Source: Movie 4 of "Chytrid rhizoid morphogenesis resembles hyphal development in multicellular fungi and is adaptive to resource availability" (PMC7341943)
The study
The authors film single cells of the unicellular chytrid fungus Rhizoclosmatium globosum (strain JEL800) by live confocal microscopy, trace their rhizoids with neuron-tracing software and measure their shape. Rhizoids are threadlike, anucleate structures used to attach and feed; they emanate from a swelling (the apophysis) and anchor the cell body (thallus).

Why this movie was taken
It is one of five movies (1-5) cited for the basic description of rhizoid development; it is probably one of the five replicate cells, with no inhibitor treatment mentioned. Plasma membranes were labelled with FM 1-43, shown here in grey. The view is a single panel, apparently a 3D rendering of confocal z-stacks in a white bounding box, with x, y, z axes at lower left. The printed clock runs from 01:00 to 11:00, read as hours:minutes; 21 frames imply about 30 min per frame. No scale bar is visible; the growth medium is not stated for this movie.

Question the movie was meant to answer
How do the length, branching and extent of a single cell's rhizoid system change, if at all, over about 10 h?

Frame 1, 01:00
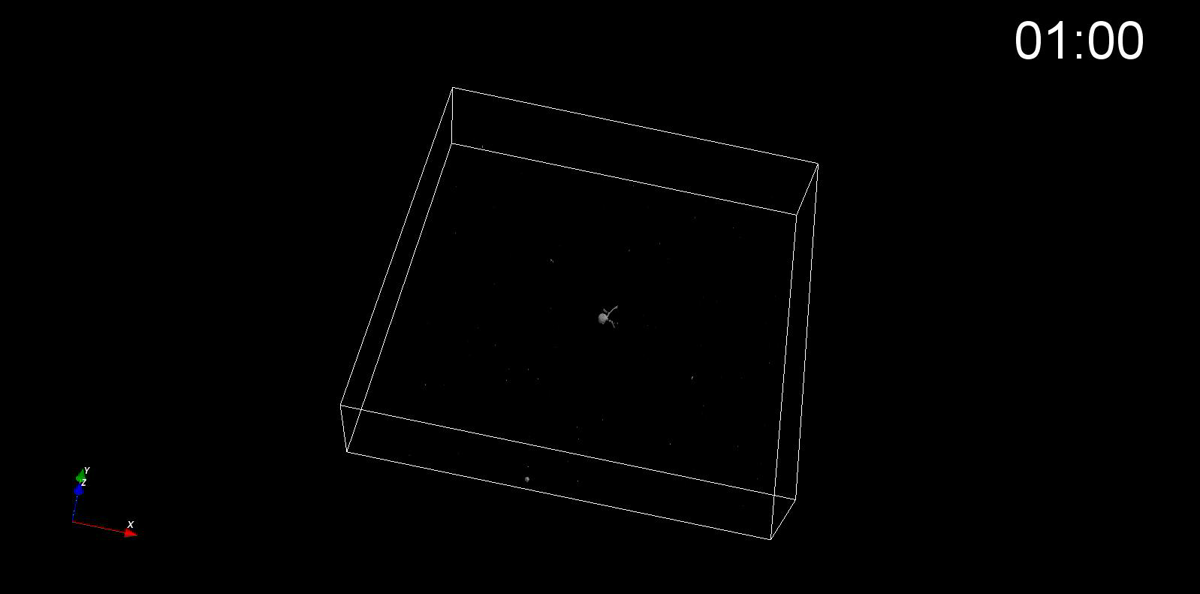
This is a single cell of *Rhizoclosmatium globosum*, a chytrid that disperses as a swimming, wall-less zoospore. In chytrids generally, the zoospore settles, loses its flagellum, builds a wall and germinates. The round thallus keeps the nucleus and later becomes a sporangium, while anucleate rhizoids anchor the cell and feed it. Because rhizoids carry no nuclei, the thallus must supply their proteins, and new membrane and wall are probably added mainly at their tips, as in fungal hyphae. FM 1-43 inserts into membrane, so it outlines both thallus and rhizoids and lets the whole network be traced. The experiment asks how one cell, apparently untreated, changes the length, branching and reach of that network over ten hours.

At 01:00 the cell has already germinated and polarised. The compact thallus bears two main rhizoids from the same side, one longer and straighter, the other short and bent, plus a small projection nearby that may be a third rhizoid or a branch. The longest reaches only about two thallus diameters, so the system is at its very start. Their shared origin suggests one rhizoid-forming site, but an apophysis is not resolved. Gaps along the finest threads probably reflect weak membrane signal rather than real breaks.

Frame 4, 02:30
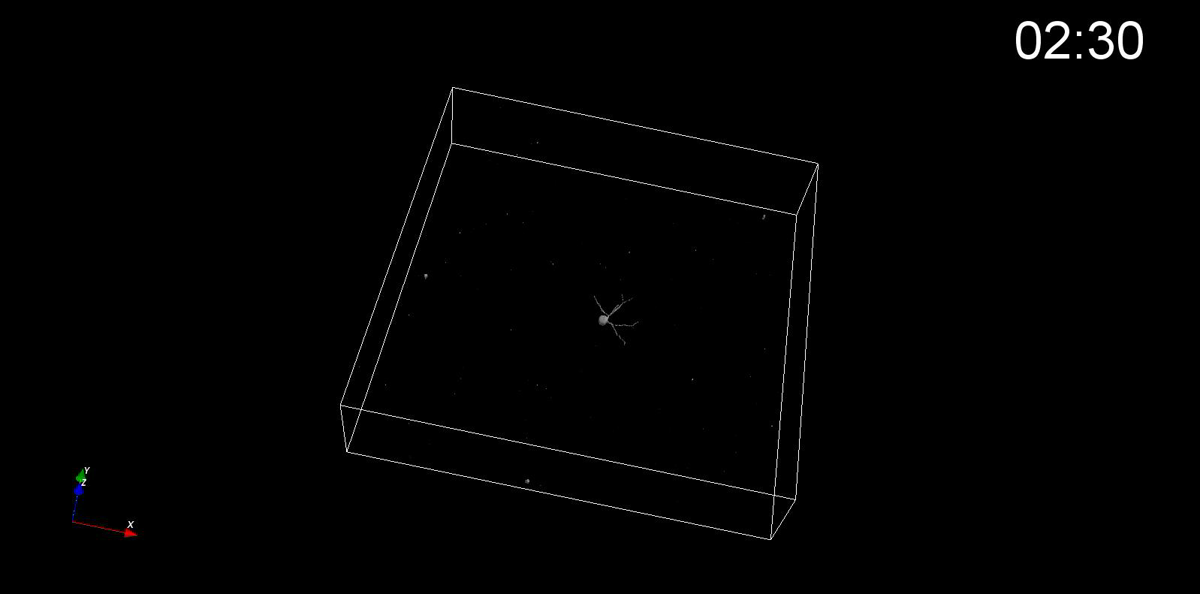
The cell is putting its growth into the rhizoids, which lengthen and branch while the thallus stays about the same size. Reach has roughly doubled, to about three to four thallus diameters. The short, bent rhizoid shows two diverging arms by 01:30, joined close to the thallus, and both then keep extending. The small projection seen at 01:00 elongates clearly by 02:00, so it was a young rhizoid or basal branch. The originally longest rhizoid forks by 02:00 where its tip lay at 01:30, and a side bud appears on its inner part at the same time, lying close alongside it by 02:30.

Older segments largely keep their course as the ends move outward, which fits tip growth, probably fed by vesicles and wall enzymes from the thallus. The cell seems to branch in two ways from the start. The outer fork fits a tip splitting its growth zone, although half-hour sampling cannot exclude a side branch formed just behind the tip; the inner bud arises well behind the tip, so it is lateral. Spreading several growing tips would widen both anchorage and the surface available for absorption. Growth still favours one side of the thallus, so the initial polarity persists.

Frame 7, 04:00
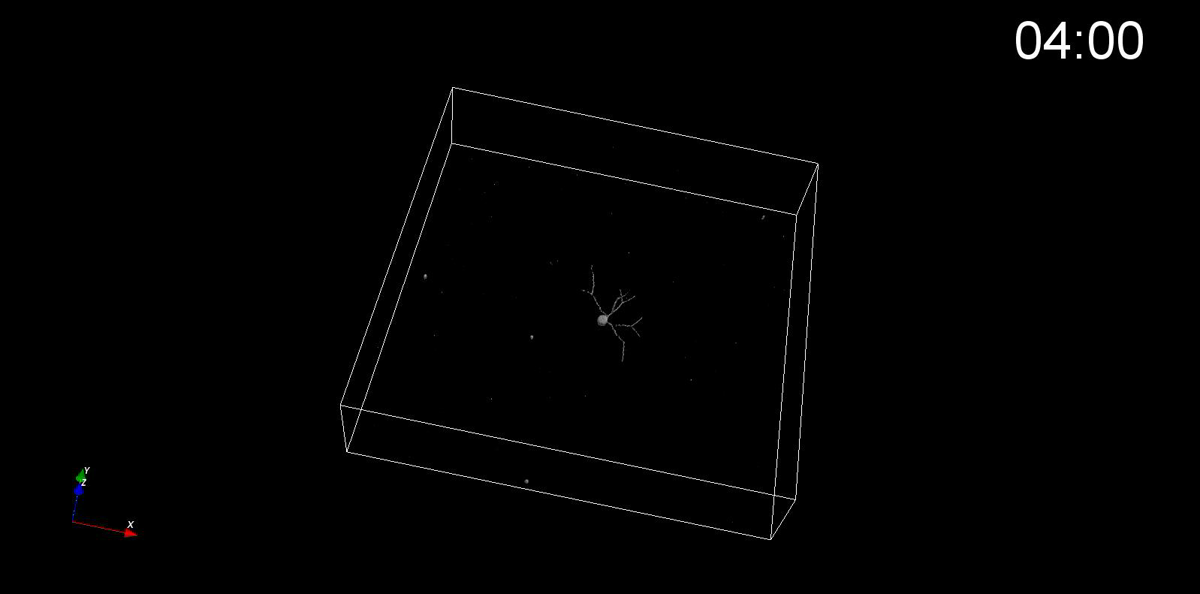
The cell is now elaborating its network as well as extending it, and growth is uneven among the rhizoids. The youngest one, the former small projection, forks by 03:30; one arm then runs on to about five thallus diameters from the cell body while the other stays short. Of the two arms of the bent rhizoid, one turns and elongates unbranched, whereas the other forks by 03:00. On the originally longest rhizoid, the forked end barely advances, but the inner side bud roughly triples by 03:30 and then shifts sideways, so it is probably not fixed to the surface. Early length therefore did not predict later growth at the tip.

Both new forks form in the same way: the growing tip first turns, and half an hour later a second arm stands at the bend, just behind the moved tip. That favours branching a little behind the tip, although a tip split with one delayed daughter would look similar. Sister tips may compete for vesicles from the thallus, or sense local conditions differently; neither is tested here. The thallus is about a tenth wider than at 02:30, so it is growing while supplying the rhizoids. Its face opposite them remains bare.

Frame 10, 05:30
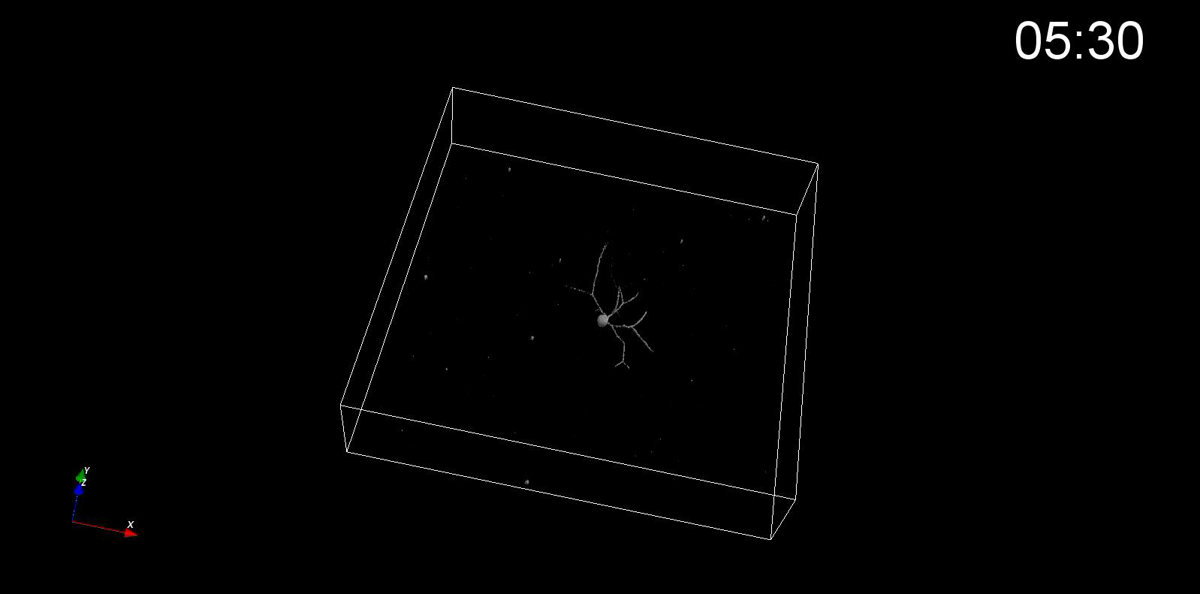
The cell keeps adding growing ends, and one arm now forks at its very tip. The unbranched arm of the bent rhizoid ends by 04:30 in a small, nearly symmetrical fork exactly where its tip lay at 04:00, and both daughters lengthen slowly. Like the outer fork at 02:00, that fits a tip splitting its growth zone in two, though a side branch formed just behind the tip remains possible.

Elsewhere, established ends extend. The youngest rhizoid's long arm nearly doubles, carrying its reach to about six to seven thallus diameters, but gains little after 05:00. Its sister arm, short at 04:00, more than doubles, so it was delayed rather than arrested. The other fork's daughters also lengthen, one more than the other. Several tips therefore grow at once, probably sharing supplies from the thallus unequally. The inner side branch of the originally longest rhizoid lies against its parent at 05:00 and stands apart at 05:30, so it is mobile and probably poorly anchored; patchy threads beyond it suggest that its far end is only partly visible. Tiny projections near the thallus at 05:30 need confirmation. The thallus widens by about another tenth.

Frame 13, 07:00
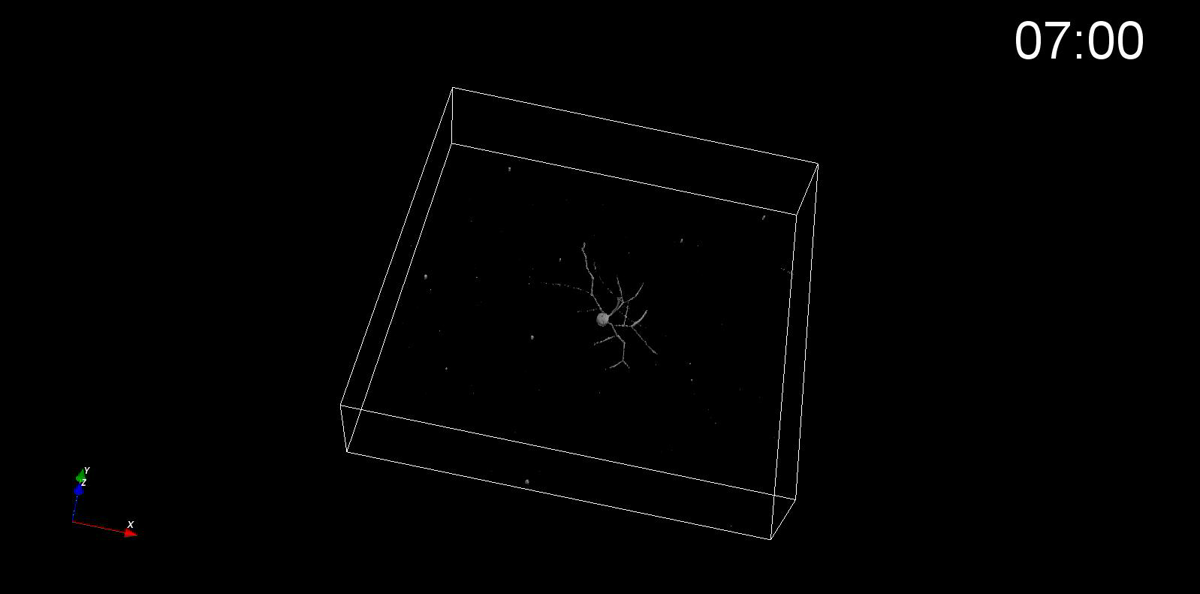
The cell is now branching mainly from segments it built earlier, thickening the network near the thallus. By 06:00 one side branch buds from the inner part of the bent rhizoid's lower arm and another from the other arm behind its fork; each reaches nearly two thallus diameters by 07:00. The tiny projection seen at 05:30 near the youngest rhizoid's base lengthens, confirming it as real, and one on the inner part of the originally longest rhizoid probably becomes the faint thread beside it. These are lateral branches, well behind the tips, so mature wall can probably be locally softened to start a new growth site.

Older ends gain unevenly: the youngest rhizoid's sister arm nearly doubles, while the bent rhizoid's symmetrical fork pauses until one daughter begins to advance at 07:00. The other fork's ends barely move, perhaps because supplies are divided among more tips. The youngest rhizoid's long arm reaches nearly eight thallus diameters at 06:00, but this gain is not kept, and the arm then kinks and swings sideways. Not every older segment holds its course; this one is probably poorly anchored, or pushed by growth or fluid. The thallus continues its steady enlargement, by about a tenth in diameter.

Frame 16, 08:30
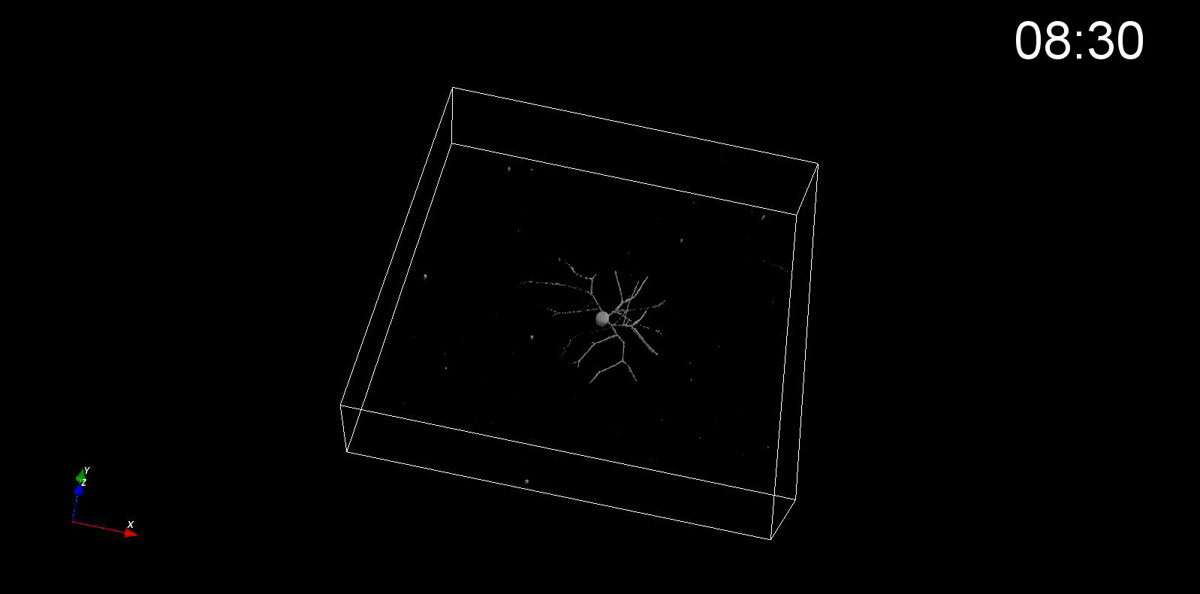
The cell is now filling in the space around itself as well as reaching outward, and growth has moved to other tips. Both daughters of the bent rhizoid's symmetrical fork, nearly stalled before, extend again and at least double. This happens while tips become more numerous, which weakens the 07:00 suggestion that divided supplies held them back. The side branch behind them also about doubles and forks at its end by 08:30, and a faint new thread from the bent rhizoid's inner part runs outward beside it. The other arm's two established tips stop. Tips therefore seem to be regulated individually.

The branch at the youngest rhizoid's base advances steadily and forks by 08:30. On the originally longest rhizoid, one thin lateral lengthens outward and seems to fork, while another thread reaches about six thallus diameters at 08:00 and has shifted and shortened by 08:30, so it is mobile or only partly visible.

The kinked long arm's outer part swings sideways, so its reach falls and its sister arm now reaches farthest, at about seven thallus diameters. A short stub at the kink may be a new branch. The thallus is about a tenth wider, so the cell body and the rhizoids grow together; the rhizoids now spread nearly all around it.

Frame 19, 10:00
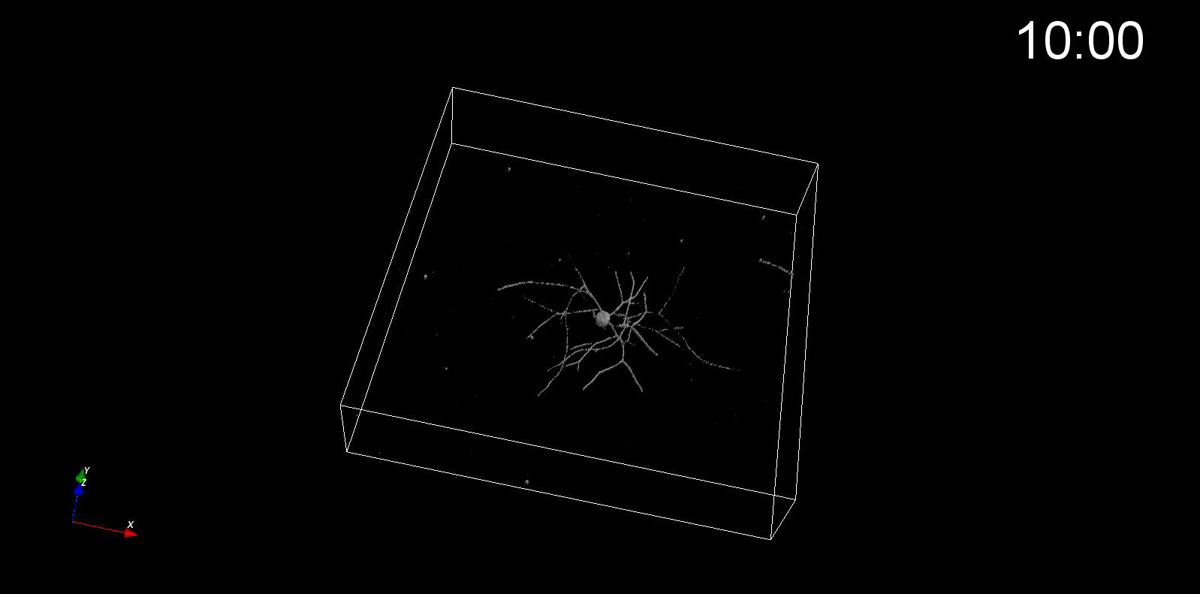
The cell is still extending its network, but some of the sudden gain in reach reflects movement and detection as well as growth. Steadier extension is visible in the youngest rhizoid's sister arm, which advances to about seven thallus diameters, and in the basal branch, whose fork has two lengthening daughters. The thread that was faint beside the bent rhizoid's side branch at 08:30 is solid by 09:00, and more laterals arise around it, including one at an old bend. The bent rhizoid's symmetrical fork adds only a little, and other tips stay put, so growth remains tip-specific.

The stub at the kink becomes a clear side branch. The kinked arm's outer part seems to fold past it by 09:30 and to run back across the side branches by 10:00, to about seven diameters from the thallus. If this is the same filament, it is more than twice as long as its outer part at 06:00, so it kept growing at about its sister's pace while only partly visible; its earlier loss of reach was not retraction.

Two long fine threads on the opposite side, barely detectable at 09:30, carry the apparent reach to about ten diameters. They lead back to the mobile thread of the originally longest rhizoid, so older filaments probably came into view. The thallus widens a little further.

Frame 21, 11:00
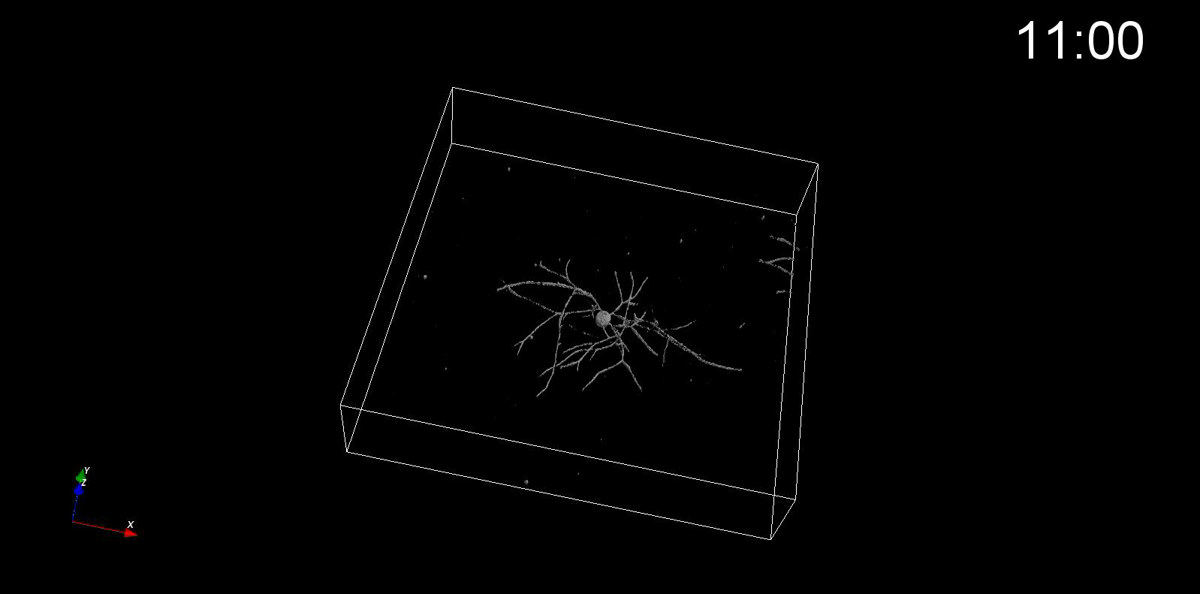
The cell is still branching, now mostly without extending its reach. The long thread on the far side keeps its tip in place, about ten diameters out, while its membrane signal strengthens. This supports detection rather than fast growth at 10:00; the thread may be thickening, and a second strand now also lies alongside part of it. A side branch hangs from it by 11:00, while its companion swings down toward it, so it is probably loosely anchored.

Clear growth continues at a few tips. One daughter of the basal branch advances and ends in a small fork, and the other lengthens until it crosses the end of the youngest rhizoid's sister arm. The wavering side branch near the old kink now shows two arms. The symmetrical fork and several other ends stay still.

Separate threads multiply at the volume's edge, probably a neighbour's rhizoids.

Over ten hours, a few short rhizoids have become a network with two dozen or more ends. The thallus has grown as well, by about 60% in diameter, or roughly fourfold in volume if it is round, and shows no zoospore release. Feeding structures and the future sporangium therefore enlarge together.

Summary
This chytrid cell builds its feeding and anchoring system as a branching network joined to one growing thallus. Rhizoids lack nuclei, so the thallus must supply their proteins or transcripts; vesicle delivery to growing tips is likely but not shown. At 01:00 the germinated cell has two short rhizoids and a small projection, all on one side. By 02:00 the longest forks at its tip and also bears a side bud well behind it, so both kinds of branching appear early. By 04:00 the rhizoids reach about five thallus diameters. At 04:30 another tip forks almost symmetrically, and from 06:00 laterals on older segments become common. By 08:30 rhizoids spread nearly all around the thallus. Tips behave individually: some stop, while the symmetrical fork's daughters pause and then extend again. Several long filaments swing, so reach does not rise smoothly. By 11:00 the network has roughly two dozen or more ends. The thallus has meanwhile widened steadily by about 60%, roughly a fourfold gain in volume if round, and has released no zoospores. Cell body and rhizoids thus grow together, as expected for the immature thallus, the vegetative stage before zoospores form (PMC8887899).

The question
Total rhizoid length, branching and extent all increase over the ten hours. In projection, visible length rises more than twentyfold and the farthest reach seven- to eightfold. A few ends at 01:00 become roughly eight by 04:00, more by 07:00 and 08:30, and about two dozen or more by 11:00. Reach goes from about two to about ten thallus diameters, and because the thallus itself grows, ten final diameters equal about fifteen starting ones. The last part appears suddenly at 10:00 and probably includes older threads that had been only partly visible; the most steadily followed arm reaches about seven. The movie answers the direction of change clearly, but the amounts only partly: there is no scale bar, fine threads are patchy, and this projected view shortens some branches. It shows one cell, so variation needs the replicates and the tracings.

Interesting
1. Slowed tips resume growth. The symmetrical fork's daughters pause from about 05:30 to 06:30, one restarts by 07:00 and both extend by 08:30, while neighbouring tips stop and stay stopped. This could mean local control of wall growth or vesicle supply. Confidence is moderate; faster imaging with a vesicle or actin marker would test it.

2. Branches form well behind tips. A side bud stands on an older segment by 02:00, and many more follow from 06:00, suggesting that mature wall can be locally reopened for growth. I am fairly sure of the position but not the mechanism. In chytrids, actin and wall synthesis are known to guide rhizoid form (PMC10512372); pulse-labelling new wall, and perturbing either one, would test it.

3. Branches often arise at bends. Two early forks appear where the tip had just turned, and later branches stand at the kink of the youngest rhizoid's long arm and at other old bends. Bending may promote branching, or a bend may mark a split whose second tip was delayed. The kinked arm also swings and seems to fold back by 10:00, so it may be poorly anchored. I am fairly sure of the positions but unsure of the link. Bending rhizoids in a flow chamber, or comparing loose with embedded cells, would test it.

